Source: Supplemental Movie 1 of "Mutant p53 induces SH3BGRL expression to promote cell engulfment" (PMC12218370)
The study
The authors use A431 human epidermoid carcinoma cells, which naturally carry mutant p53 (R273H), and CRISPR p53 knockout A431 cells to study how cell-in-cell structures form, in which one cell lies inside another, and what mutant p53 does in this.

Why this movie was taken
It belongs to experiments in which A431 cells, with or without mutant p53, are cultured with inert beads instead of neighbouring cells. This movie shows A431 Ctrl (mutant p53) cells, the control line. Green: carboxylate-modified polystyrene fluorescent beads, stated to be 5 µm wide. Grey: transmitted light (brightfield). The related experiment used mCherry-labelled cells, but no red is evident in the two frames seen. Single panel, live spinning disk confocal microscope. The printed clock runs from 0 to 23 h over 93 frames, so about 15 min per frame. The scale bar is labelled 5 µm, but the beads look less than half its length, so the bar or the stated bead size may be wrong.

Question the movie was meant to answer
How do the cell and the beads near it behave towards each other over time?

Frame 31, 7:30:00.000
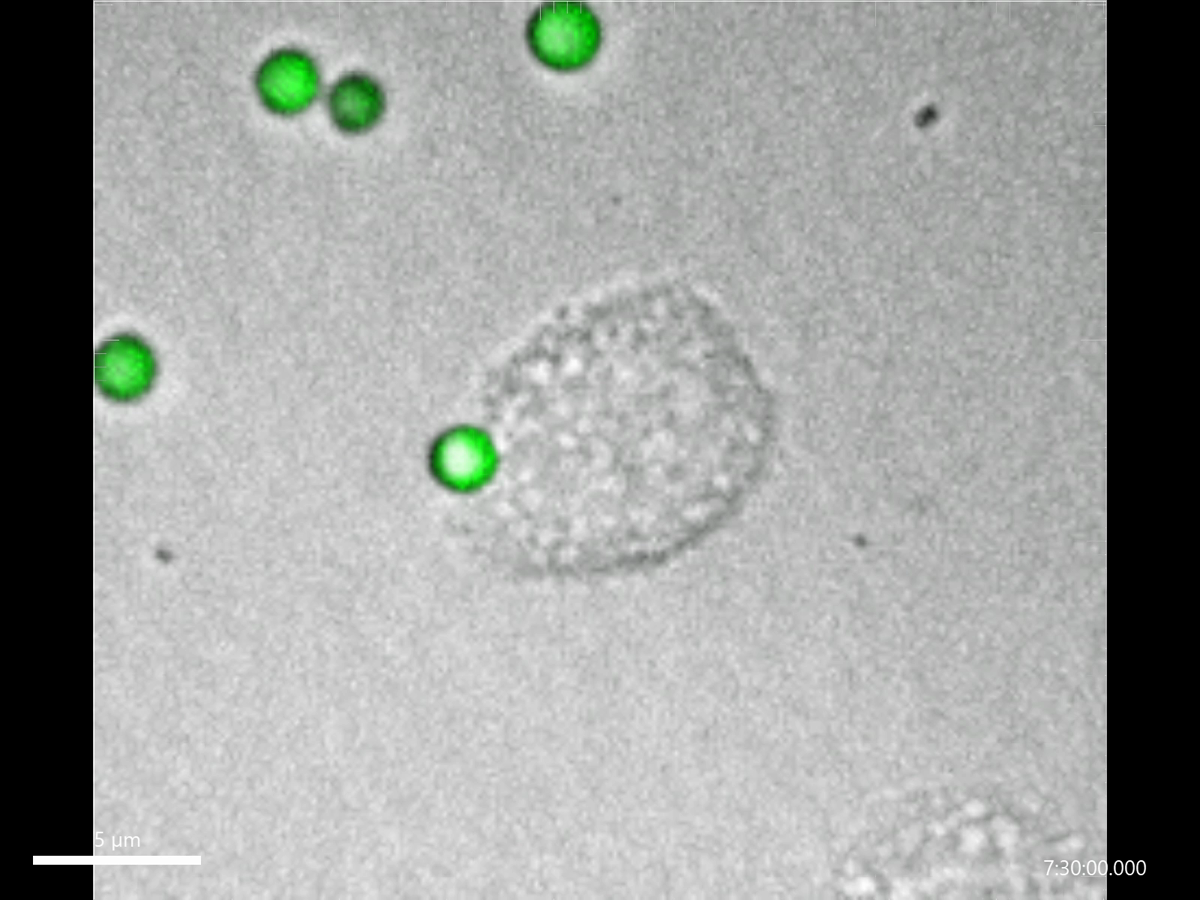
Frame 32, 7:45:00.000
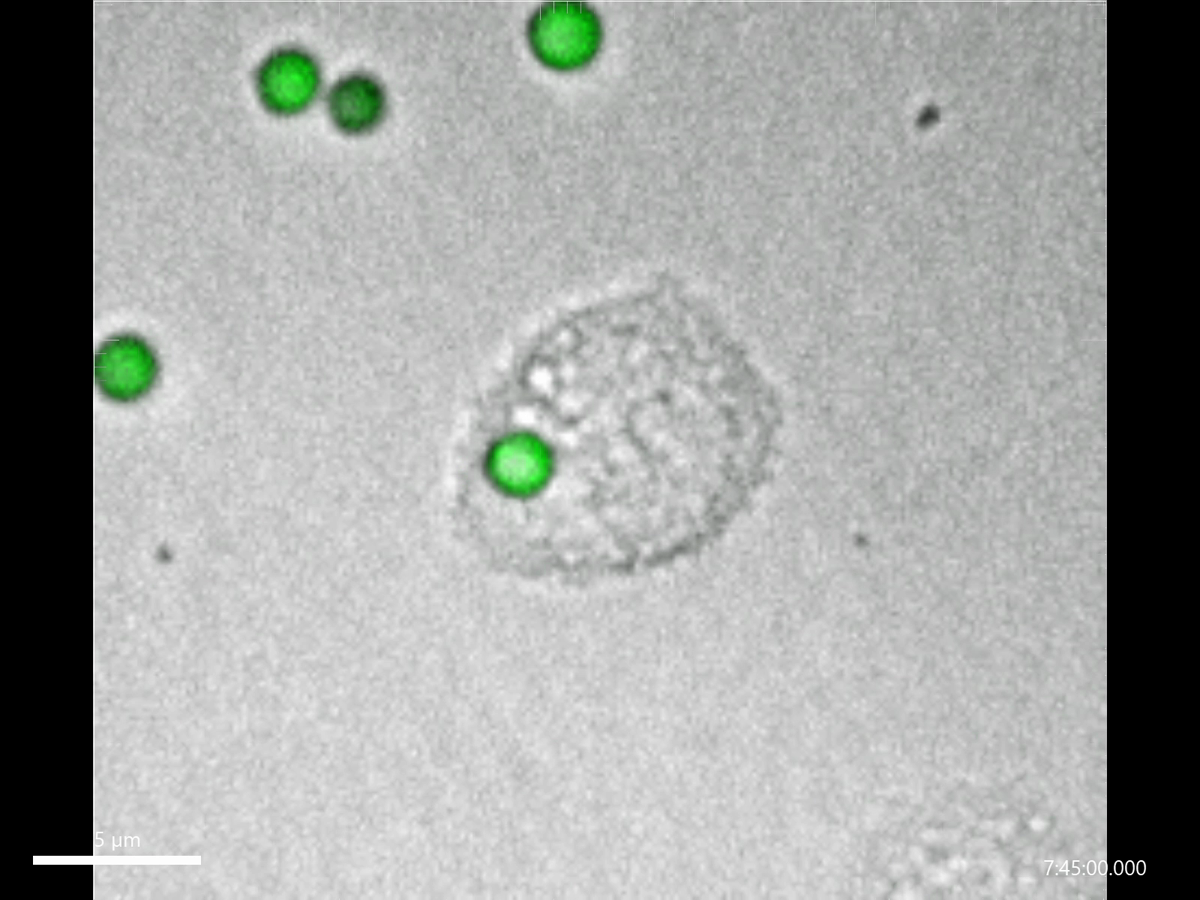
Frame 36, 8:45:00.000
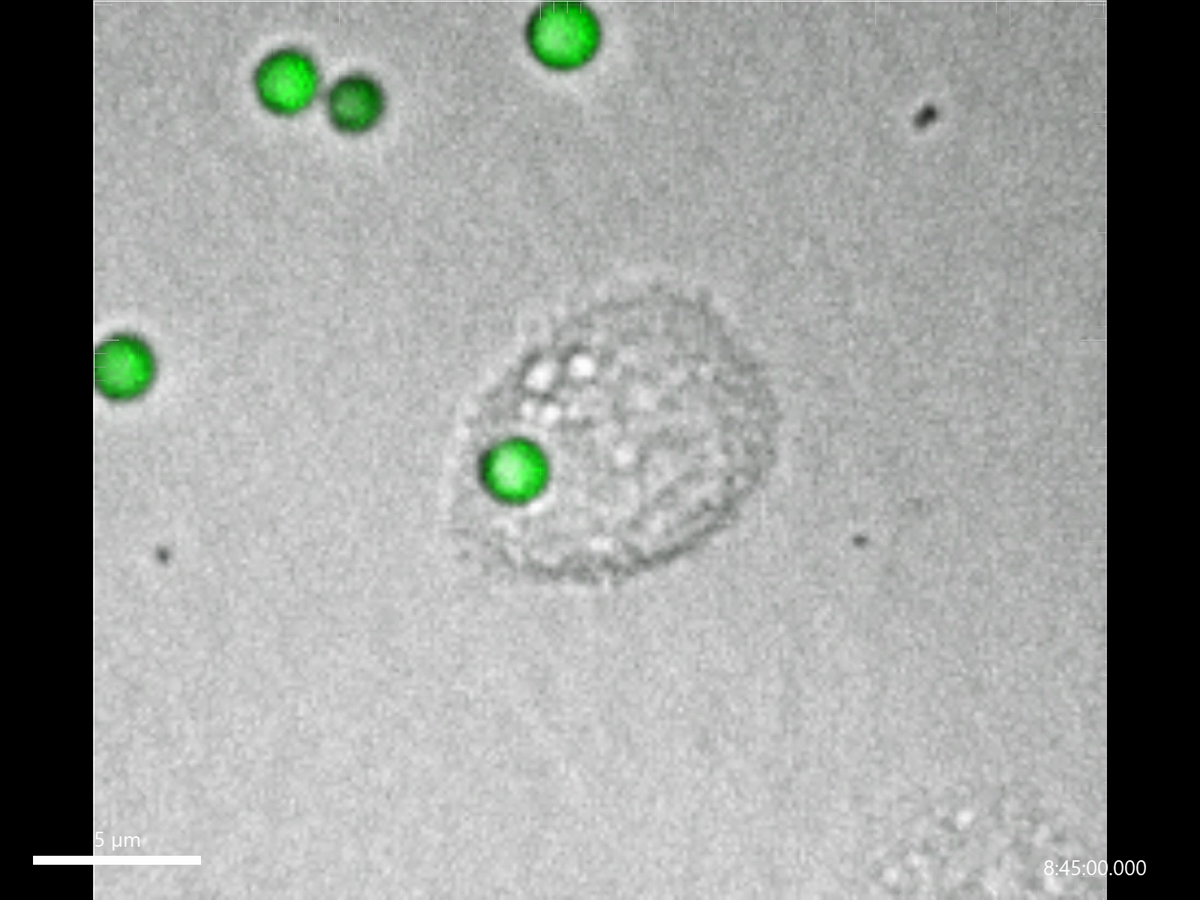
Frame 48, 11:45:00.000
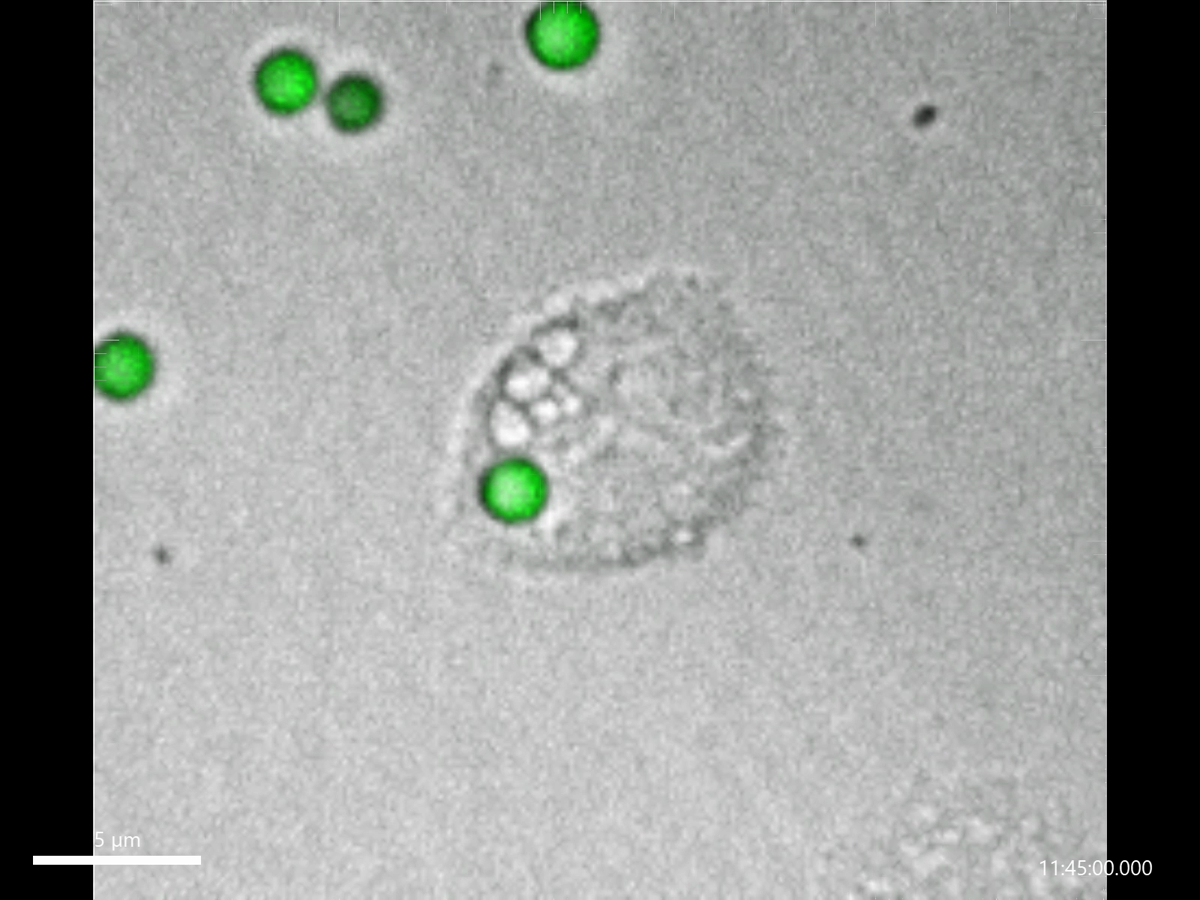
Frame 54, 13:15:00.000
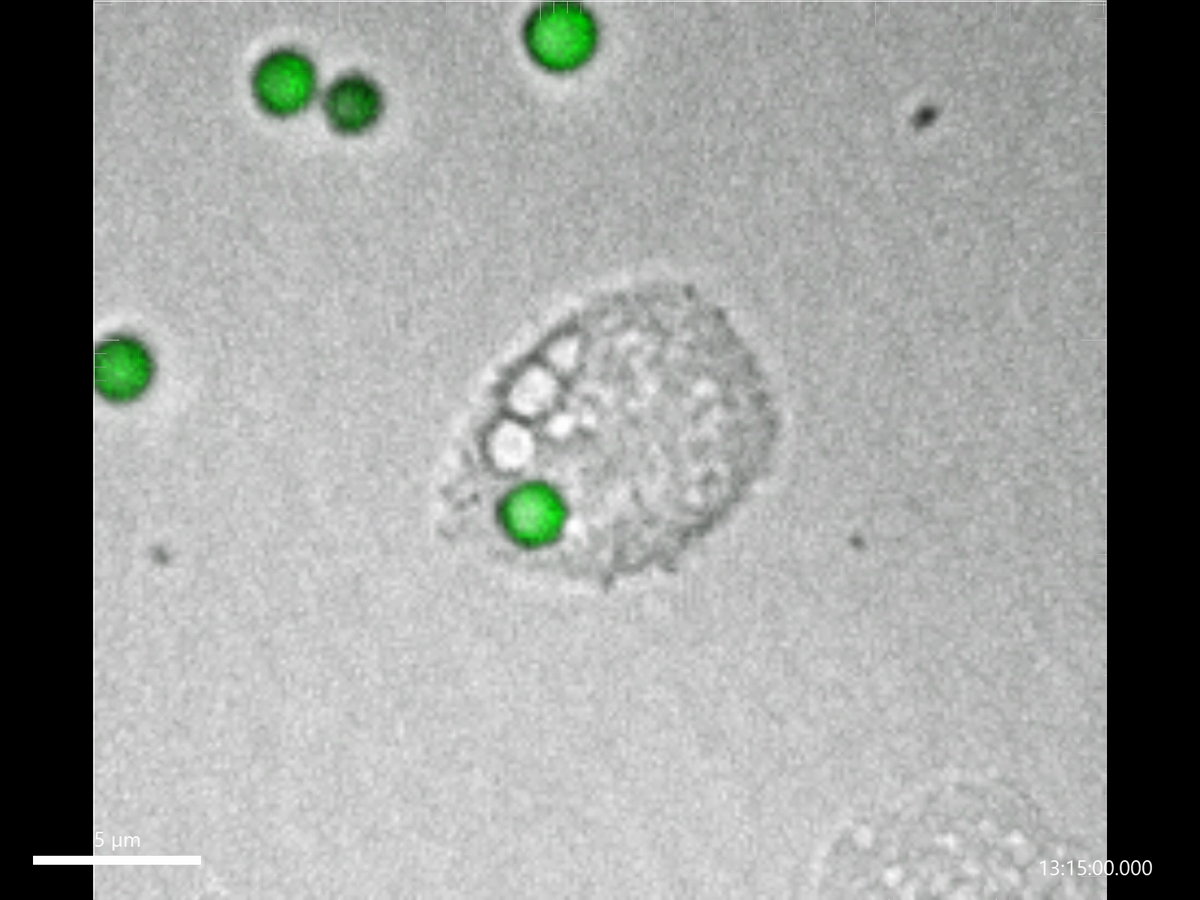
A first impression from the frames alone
A one-sided row of vacuoles builds up beside the bead, from precursors that predate its inward step. Seen: two small vesicles lie under the bead-side margin by frames 29–31, while the bead is still outside. More become distinct in the frame in which the bead moves in. They then grow for hours into a row under the margin, the largest about 0.85 of a bead width by 14:45. The rest of the cell makes no comparable row in this period. Established: ruffling can form macropinosomes, and endolysosomes can swell. Inference: local ruffling around the stuck bead may drive macropinocytosis at that site, or the cell may already have had an endocytically active side that also captured the bead. The order of events argues against the inward step starting the vacuoles, but prolonged surface contact could have.

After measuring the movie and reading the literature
Bubbles gather in a cell beside swallowed bead
In one cancer cell filmed for 23 hours, two small clear bubbles could be followed under the edge where a plastic bead was stuck, about an hour before the bead slipped inward, and then grew with others into a one-sided row; with one unlabelled cell, whether the bead caused them is untested.

What decides the cause could not be tested: the movie has no fluid or organelle marker, no bead-free cell and no second bead-bearing cell, and the paper has no other movie. All that follows is one cell and one event.

A bead sits at the margin of an A431 cell for over seven hours, then moves inward by 0.8 bead widths between 7:30 and 7:45, the largest displacement in the movie. The first reader said that a one-sided row of vacuoles beside it grows from vesicles older than this step. The pixels support that. At the main threshold no bright spot persists for four frames anywhere in the cell before 6:30; two then appear under the bead-side margin and are followed without a gap through the step and for over six hours. Two more appear near the bead in the frame of the step. The first grows from 21 to 30 px by frame 44, and the largest in the row reaches 56 px, 0.82 bead widths, at 14:45. In frames 32-45 the bead half has 3.9 strong spots per frame and the far half 0.14; earlier there was no bead-side excess, and it disappears again in frames 61-71.

Three results limit this. Artificial spots of the same contrast are found in 56 of 75 trials but fainter ones almost never (1 of 75), so 6:30 is when the pair becomes trackable, not proven onset. A looser threshold also gives a short-lived bead-side chain at frames 16-19. And the bead's optical centre dims at 6:30, recovers once at 7:30, then stays low, with no focus jump in free beads at that time, although focus drifts later. The bead may already have been lifted or partly wrapped (inference), so the vesicles precede the sideways step but perhaps not the start of uptake.

Macropinosomes or swollen endosomes are the likeliest identity: A431 cells macropinocytose after EGF. But no ruffle is seen closing into a vesicle. The far side looks like a thick smooth domain, perhaps nucleus, so vacuoles may just occupy the roomy side where the bead also sat.

The paper reports bead uptake only; its Fig. 2G appears to show this cell late, with no row evident, and neither text nor legends mention these vacuoles. The nearest case I read is macropinosomes surrounding entering Shigella; vesicles also gather at amoeba phagosomes and at bead cups in epithelial cells. What is left is a slow, one-sided row beside an inert bead: a plausible new instance of a known kind, with its cause untested.

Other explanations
1. Cell polarity without the bead (0.4): the far side looks like a smooth rounded thick domain, perhaps nucleus, at frame 66, leaving the bead side as the roomy cytoplasm. For: row flanks rather than surrounds the bead; later vacuoles also appear centrally. Against: timing near the bead's changes, but n=1. 2. Shared earlier process (0.25): wrapping or lifting of the bead began near frame 27, so vesicles and uptake start together and 'before uptake' holds only for the sideways step. For: bead-centre dimming at 27-30 without a free-bead focus jump. Against: it reverses at 31, and could be a height wobble. 3. Spontaneous or stress vacuolation in long imaging (0.25, overlaps 1): vacuoles can appear over hours in many settings, for instance hypotonic medium; debris and shape changes appear around this cell late. Against: one-sided, and largely gone by the end. 4. Focus or detection limit (0.1 for the row, larger for exact onset): no focus jump at frames 27-31, but spots at 0.6 times the contrast are missed, so true onset may be earlier. 5. Bead on top of the cell rather than inside: not excluded; the paper's orthogonal view has a z-elongated bead and no membrane marker.

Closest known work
Nearest: PMC4868309 (passages read): Shigella entry into epithelial cells forms new dextran-filled macropinosomes around the entry site, separate from the bacterium's own compartment; same geometry, but driven by bacterial effectors, over minutes, mostly under 1 um. Left as new: a slow (hours), one-flank row of large vacuoles beside an inert bead, seen in one cell. Others: PMC13143211 (passages read): early macropinosomes cluster around and fuse with phagosomes in Dictyostelium, seconds to minutes after engulfment. PMC10356898 (passages read): late endosomes and lysosomes move to forming cups around PS-coated 4 um silica beads in RPE1 cells; vesicles at the site before internalisation, but small. PMC13765058 (passages read): calcium sulfate particles cause vacuolation, rising to 24 h then falling; it contrasts this with latex beads; one-sidedness not seen in the passages read. PMC9012786 (passages read): A431 EGF-induced ruffles and macropinocytosis, no beads. PMC11599563 (passages read): late vacuoles after hypotonic exposure; lists phagocytosis among settings with vacuoles. PMC6692393 (not opened, abstract): TAT-nanoparticles induce bystander particle uptake by macropinocytosis.

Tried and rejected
First blob script gave no output and was rewritten (replaced by). Single-frame brightness cannot separate precursors from transient spots, so persistence was used and then checked with artificial spots: 56 of 75 found at the precursors' contrast, 1 of 75 at 0.6 times it, so a true onset at frame 27 was dropped. A focus jump at frames 27-31 was not found; slow focus drift later remains. Fixed-position tracking of the pair fails after about frame 47 because the row slides along the margin. The neighbour at lower right cannot serve as control: only its edge is in view, with blurred spots and a bleb-like body at frame 1. Swollen membrane around the bead itself is rejected as the row: the vacuoles are separate rimmed bodies.

